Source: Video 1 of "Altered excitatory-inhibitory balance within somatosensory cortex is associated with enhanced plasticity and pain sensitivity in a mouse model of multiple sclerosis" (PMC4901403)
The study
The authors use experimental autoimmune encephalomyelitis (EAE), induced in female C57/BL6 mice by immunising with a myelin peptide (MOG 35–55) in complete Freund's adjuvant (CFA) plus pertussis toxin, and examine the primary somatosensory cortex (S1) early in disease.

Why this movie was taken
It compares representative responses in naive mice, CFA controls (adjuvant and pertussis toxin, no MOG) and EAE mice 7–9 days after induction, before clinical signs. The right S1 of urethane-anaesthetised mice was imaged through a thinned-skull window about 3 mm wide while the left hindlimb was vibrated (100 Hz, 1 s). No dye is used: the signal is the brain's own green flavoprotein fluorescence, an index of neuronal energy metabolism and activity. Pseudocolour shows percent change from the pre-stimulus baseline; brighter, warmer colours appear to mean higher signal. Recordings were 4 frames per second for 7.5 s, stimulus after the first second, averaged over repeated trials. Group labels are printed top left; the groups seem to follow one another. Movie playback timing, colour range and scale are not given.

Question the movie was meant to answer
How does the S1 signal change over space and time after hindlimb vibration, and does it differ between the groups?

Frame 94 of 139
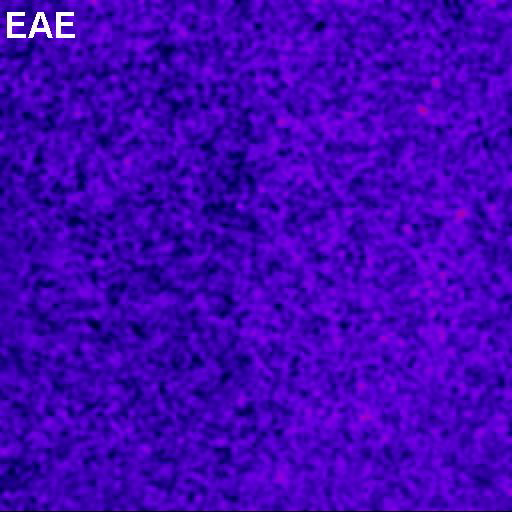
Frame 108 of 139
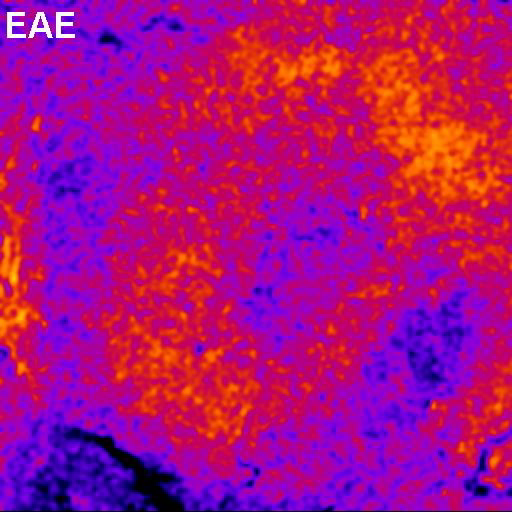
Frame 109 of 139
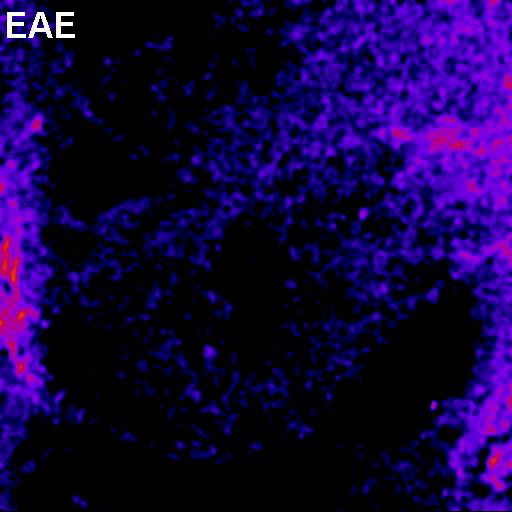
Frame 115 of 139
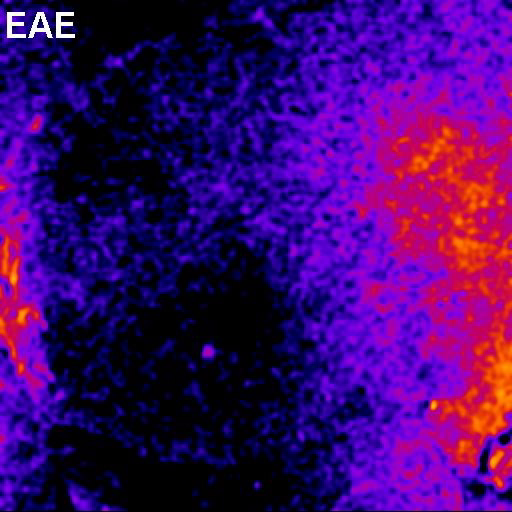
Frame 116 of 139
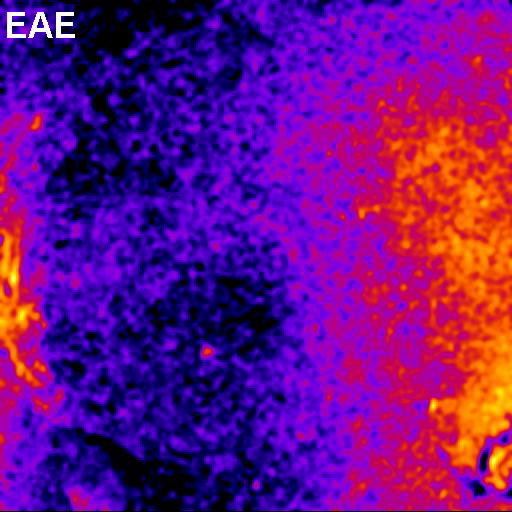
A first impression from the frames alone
Before clinical signs, EAE cortex gives a saturating, nearly window-wide and prolonged hindlimb response; CFA is intermediate and naive smallest. Seen: naive peaks as a modest focus on a diffuse rise (28-29). CFA peaks as a strong, bounded focus (52, 75). EAE saturates the focus and drives most of the window (99, 121, 123), with the focus still strong at 103 and 127. Resting maps look alike, which suggests one display scale. Inference: early cytokine or microglial action could raise excitation or weaken interneuron inhibition, with a small share from adjuvant and pertussis toxin. Stronger mitochondrial or vascular coupling could give the same picture. This is the effect the movie was made to test, shown in one animal per group.

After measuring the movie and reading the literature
EAE brains over-respond to touch before symptoms
Before any paralysis, the touch area of the one filmed mouse with an MS-like disease lights up more strongly, widely and lastingly when its hindleg is vibrated than in one naive and one adjuvant-only mouse; this is the source paper's own headline result, plotted there for 3 to 5 mice per group.

Not testable here: haemoglobin correction, electrical or calcium recording, per-animal data, and drug tests at this stage. The mechanism is therefore inference.

Vibrating the hindlimb before paralysis gives a larger flavoprotein response in the touch cortex of the filmed EAE mouse than in the filmed CFA and naive mice, one animal each. On Fig. 1a's colour bar (sharing with the movie is inferred), the focus peaks at about 0.24% in naive, 0.35% in CFA and at or above 0.60% in EAE, where the display clips for about 2 s. Signal above 0.2% covers 3%, 17% and 84% of the frame. The focus stays above 0.1% for 7, 11 and 16 recorded frames.

Some measurements limit this. Each recording is played twice, with 15 or 16 identical frame pairs per group, so the later burst is not replication. By self-scaled half-maximum area, CFA is smaller than naive. CFA and EAE are equal in the first responding frame. A whole-window fall near 5 s shapes the late decay.

In the second movie, at clinical onset, 1 of 1 untreated EAE mouse saturates and 0 of 3 comparison mice do.

This is the source paper's central result. Fig. 1 shows larger peak and area and longer decay in EAE (n=4) than in naive (n=3) and CFA (n=5), with naive and CFA not significantly different. The text cites this movie. An adjuvant share is thus unsupported. The forelimb response is unchanged at this stage.

The best explanation is a shift toward excitation. The paper shows less perisomatic PV and more VGLUT1, more microglia, no T cells, and phenelzine normalising EAE but not altering CFA at onset. PMC8327179 independently reports preclinical hyperactive somatosensory neurons. Against a simple loss of inhibition, PV cell number is unchanged and surround inhibition did not differ at onset. Microglial or cytokine causation is untested, though the authors also propose it, as well as spinal sensitisation.

The main rival is blood or mitochondrial coupling. Haemoglobin masks this fluorescence, and no correction is described in the Methods read. EAE exceeds CFA by the second responding frame, which argues weakly against it. Late undershoot gives mixed evidence: deep in the filmed EAE mouse, but deepest for CFA in group traces.

The observation is sound for these mice and backed by the group data; the mechanism is partly supported; nothing is left as new.

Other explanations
1. Altered blood or mitochondrial coupling instead of neural activity: about 20% as main cause, higher as a contributor. For: haemoglobin absorbs this light and uncorrected signals are underestimated during activation, so weaker vasodilation could enlarge and prolong the EAE signal; vessels stand out dark; no haemodynamic correction appears in the Methods read. Against, weakly: EAE exceeds CFA by the second and third response frames (0.41 vs 0.25, >=0.60 vs 0.35), although the first frame is equal, so my earlier statement that EAE was 'far larger at first rise' was too strong. The filmed EAE mouse does not lack a late negative phase (focus clipped at -0.1% for 9 frames, CFA near floor for 5, naive 0), but group traces show CFA with the deepest undershoot (about -0.12%) and EAE about -0.07%, so this test does not settle it. 
2. Ascending spinal sensitisation: proposed by the authors because hindlimb changes precede forelimb. Compatible with the best explanation and not separable here.
3. Depth of anaesthesia, skull thickness or a chosen extreme animal: about 7% as whole cause. CFA in the movie (0.35-0.39%) is above its group mean (about 0.30%); the EAE mouse clips near its group mean (about 0.63%). Not testable per animal.
4. Different colour scales: under 3%. One bar in Fig. 1a, common zero, and numerical group data agree.
5. Global drift: affects the late phase, but focus minus surround still peaks at 0.17, 0.31 and 0.59%.

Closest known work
Nearest: PMC4901403 (opened; the source): same recordings, same three measures, same reading. Left as new: nothing; the suggested adjuvant share is contrary to its statistics.
PMC8327179 (opened in passages): two-photon calcium imaging, awake EAE mice, somatosensory L2/3; hyperactivity mainly preclinical, raised sEPSC frequency. Same: preclinical hyperactivity. Differs: spontaneous activity, no hindlimb map.
PMC4055863 (opened in passages): fewer PV interneurons and inhibitory input in EAE motor cortex at day 30. Differs: late, M1, histology.
PMC5759369 (opened in passages): haemoglobin correction for flavoprotein imaging; basis of the vascular rival, no EAE.
Yang 2014 and Tambolo 2015 (spelling as in the source) known only through the source Discussion, not opened.

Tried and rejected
Two bursts per group as two trials: rejected, one recording looped. 'EAE far larger from the first responding frame': rejected on re-measurement, first frame equal to CFA. Late undershoot as a test of weakened vasodilation: inconclusive, movie and group traces disagree. Vessel-versus-tissue contrast as a blood test: not interpretable, EAE tissue clips at both ends of the scale. Late whole-window drop as purely instrumental: not established. Automatic label segmentation of Video 2 failed; limits were taken from printed labels and re-measured. EAE frame 117 was misplaced in a check and corrected in a check.

